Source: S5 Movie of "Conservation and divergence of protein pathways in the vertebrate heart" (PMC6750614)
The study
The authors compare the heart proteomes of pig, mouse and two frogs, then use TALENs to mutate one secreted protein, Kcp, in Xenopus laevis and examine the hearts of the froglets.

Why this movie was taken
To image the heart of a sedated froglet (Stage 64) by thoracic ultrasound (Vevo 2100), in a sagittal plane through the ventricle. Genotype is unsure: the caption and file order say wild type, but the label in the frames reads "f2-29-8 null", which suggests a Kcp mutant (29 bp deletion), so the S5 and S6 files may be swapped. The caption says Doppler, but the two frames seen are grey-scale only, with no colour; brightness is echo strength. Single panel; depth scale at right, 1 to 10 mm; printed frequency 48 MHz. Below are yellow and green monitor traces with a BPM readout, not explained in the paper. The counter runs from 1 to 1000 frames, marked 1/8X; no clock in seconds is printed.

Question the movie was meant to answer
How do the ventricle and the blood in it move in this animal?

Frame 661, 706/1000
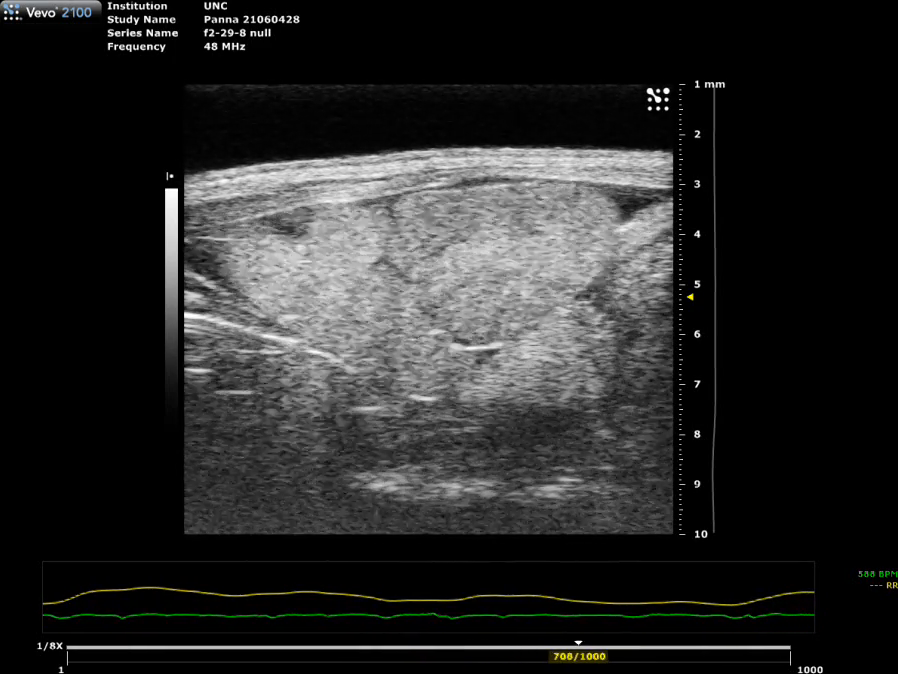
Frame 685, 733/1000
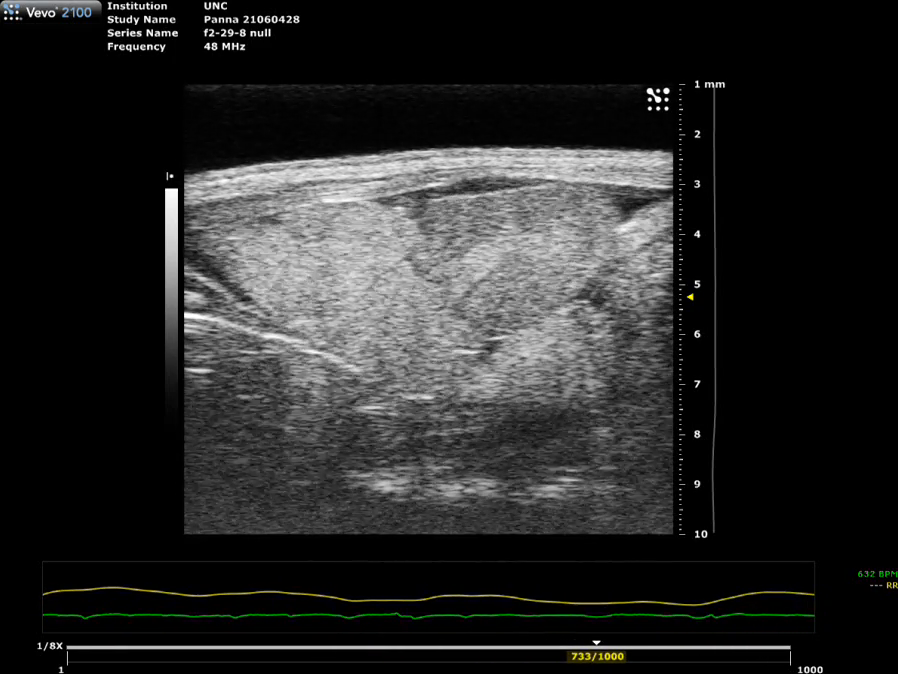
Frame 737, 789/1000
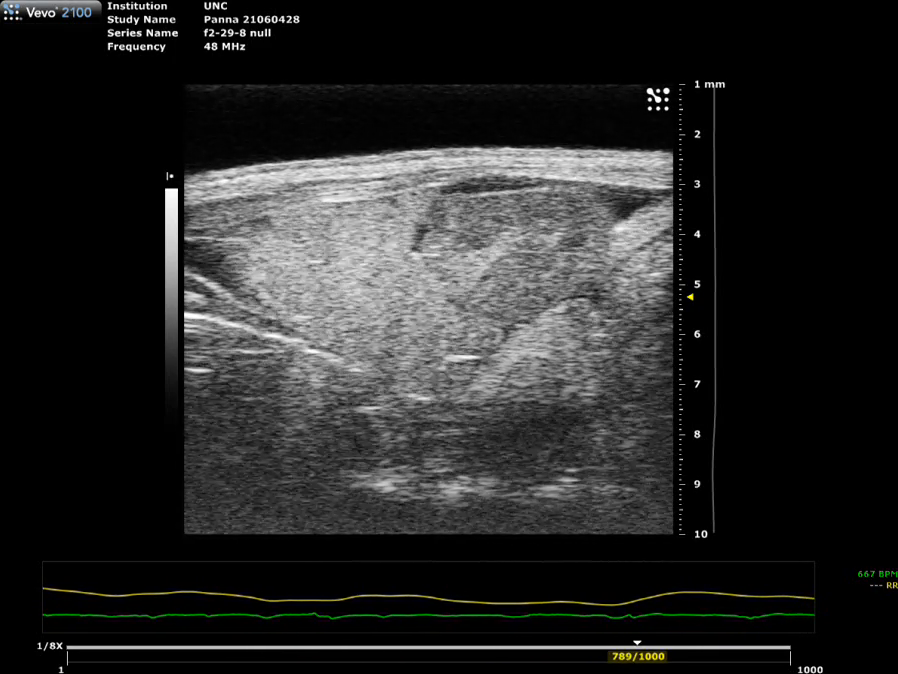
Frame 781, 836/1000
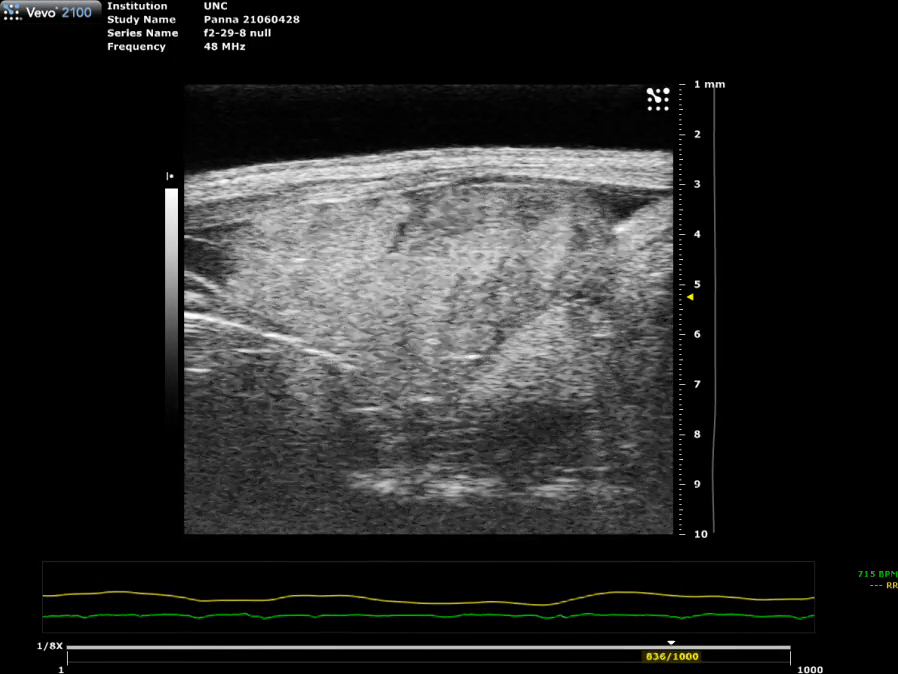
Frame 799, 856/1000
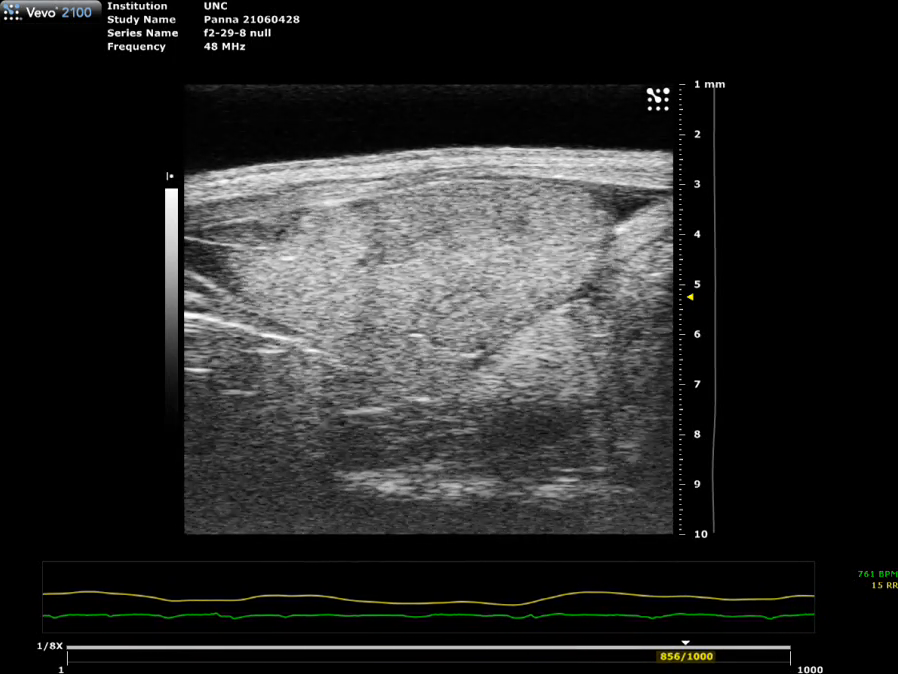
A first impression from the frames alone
The ventricle brightens inside before its outline grows: blood inflow, or a contraction-linked change in the muscle's own echo?. Seen: around clock 771-789 and again at 974-1000, the core's sharp edges soften and speckle spreads into the dark tissue behind it. Over the same intervals the base barely moves and the front fluid cleft hardly narrows. The notes read this brightening as blood entering spaces between trabeculae. If blood entered while the outline stayed the same, volume would have to come from elsewhere: residual blood moving within the sponge, or expansion out of plane. Established: mammalian myocardium shows cyclic backscatter, weaker near end-systole and stronger in diastole, so the muscle itself may brighten as it relaxes. Inference: the earliest brightening may report relaxation or internal redistribution, with true inflow starting only when the outline expands. The spread from the atrial side still favours some inflow.

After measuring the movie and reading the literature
Froglet ventricle brightens, probably as blood enters
In ultrasound of one froglet heart, over four beats, the ventricle's outline had already begun to grow when its inside brightened, and the brightening mostly came with a scrambling of the echo texture as moving blood would give, although the direction of flow could not be measured.

Two tests that would settle this, Doppler in this plane and a saline-perfused heart, cannot be run from the movie. A third, tracking speckle to find flow direction, was run and found none. S6, the only comparable movie, does not repeat the pattern cleanly. What follows is one animal and four full beats.

A frog's ventricle is a sponge, so its grey level mixes muscle and blood. The first reader saw it brighten before its outline grew and suspected a change in the muscle's echo. The dark/bright cycle is real in 4 of 4 beats, but its stated timing is not. At clock 771-789 the bright fraction is still falling. When it turns up, about frame 747 in the last full beat, the front cleft has already lost 31-48% of its dark area and the base has retreated by 5-12 pixels, in 4 of 4 beats. The volume puzzle largely goes away, although out-of-plane volume is unseen.

Relaxing muscle should keep its speckle pattern while brightening; flowing blood should scramble it. Static liver keeps a correlation of 0.94-0.99, unrelated frames give 0.25, and simulated strain up to 5% gives 0.93. At end systole the walls are coherent (0.85-0.90). Then a scrambled band joins the atrioventricular side and spreads along the outer core to the apex, without reversal in 3 of 4 beats and with one 2-frame reversal in the other. Brightening follows scrambling by a median of 2 frames in 4 of 4 beats, but loosely: 38-40% of pixels brighten first, and some sites scramble about 35 frames before brightening. While still coherent, the back wall gains 2-8 levels and the liver behind it 3-5, against 40-50 in full filling. The wall clearly exceeds the liver in 2 of 4 beats, so a small muscle contribution stays open.

The best explanation, about 80%, is echogenic blood filling the sponge. The nearest paper, on axolotl, states that amphibian blood is highly echogenic from nucleated red cells; tracer ultrasound in Xenopus laevis shows blood entering a central lumen and trabeculae. That scrambling means blood is inferred: trabeculae moving out of plane could also do it.

The source paper does not report this. What remains new is a filling order: front and outer core first (16 of 16 site-beats), deep flank and apex later (20 of 20), near the base jump. Its cause is untested. Printed labels read 'null' in S5 and 'het' in S6, opposite to the captions. Mostly, this is ordinary filling.

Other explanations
1. Intrinsic muscle echo change on relaxation: as main cause 0.07; as a small contributor, open. FOR: the coherent back wall gains more than the liver behind it in 2 of 4 beats (8.0 against 5.0; 7.3 against 2.9), about equal in 1 (4.7 against 4.2), less in 1 (2.2 against 3.3); 38-40% of pixels brighten before K<0.45; mammalian cyclic backscatter is established knowledge. AGAINST: coherent gain is 2-8 levels against 40-50 in full filling.
2. Through-transmission: seen as a minor part. Liver behind the heart cycles by about 17 levels (141-158) while coherent (K 0.94-0.99). It cannot explain the front wall.
3. Residual blood redistributed at constant volume: 0.07. AGAINST: cleft and base moved before onset in 4 of 4 beats. Out-of-plane volume is unseen.
4. Plane shift or out-of-plane muscle motion: 0.06. AGAINST: skin and liver keep K near 1; same order in the beats. Not excluded for the ventricle alone.
5. Gain or splice artefact: rejected; skin flat, no frozen frames.

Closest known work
Nearest: PMC9705478 (opened; axolotl micro-echocardiography). Same: amphibian single trabeculated ventricle; blood stated as highly echogenic from nucleated red cells; Ringer's as dark contrast. Differs: salamander; in the passages read, no timing of native brightening.
PMC13570341 (passages read; Xenopus laevis contrast ultrasound). Same species, atrial blood followed into central lumen and trabeculae. Differs: microbubbles, about mixing; no native-blood brightness or beat-phase map in the passages read.
PMC13178903 (passages read; blood speckle imaging in phantoms): same principle, other system.
PMC6863465, PMC11348193 (abstracts only): flow decorrelates speckle, in vessels.
Left as new: only the per-region order of filling in one froglet.

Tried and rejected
Flow direction by ensemble speckle tracking: no displaced peak; the method finds the static liver (0.98-0.99 at zero shift) but was not tested on a known moving target, so it says nothing about direction. Automatic back-edge and apex-edge tracks jumped between features and were dropped. Core half-rise times are unreliable (amplitude 10-20). Doppler red area in S1-S3 varies (S2 1808-3571 px) but cannot be aligned to S5. S6 coupling tested, absent overall. Real seconds not used.

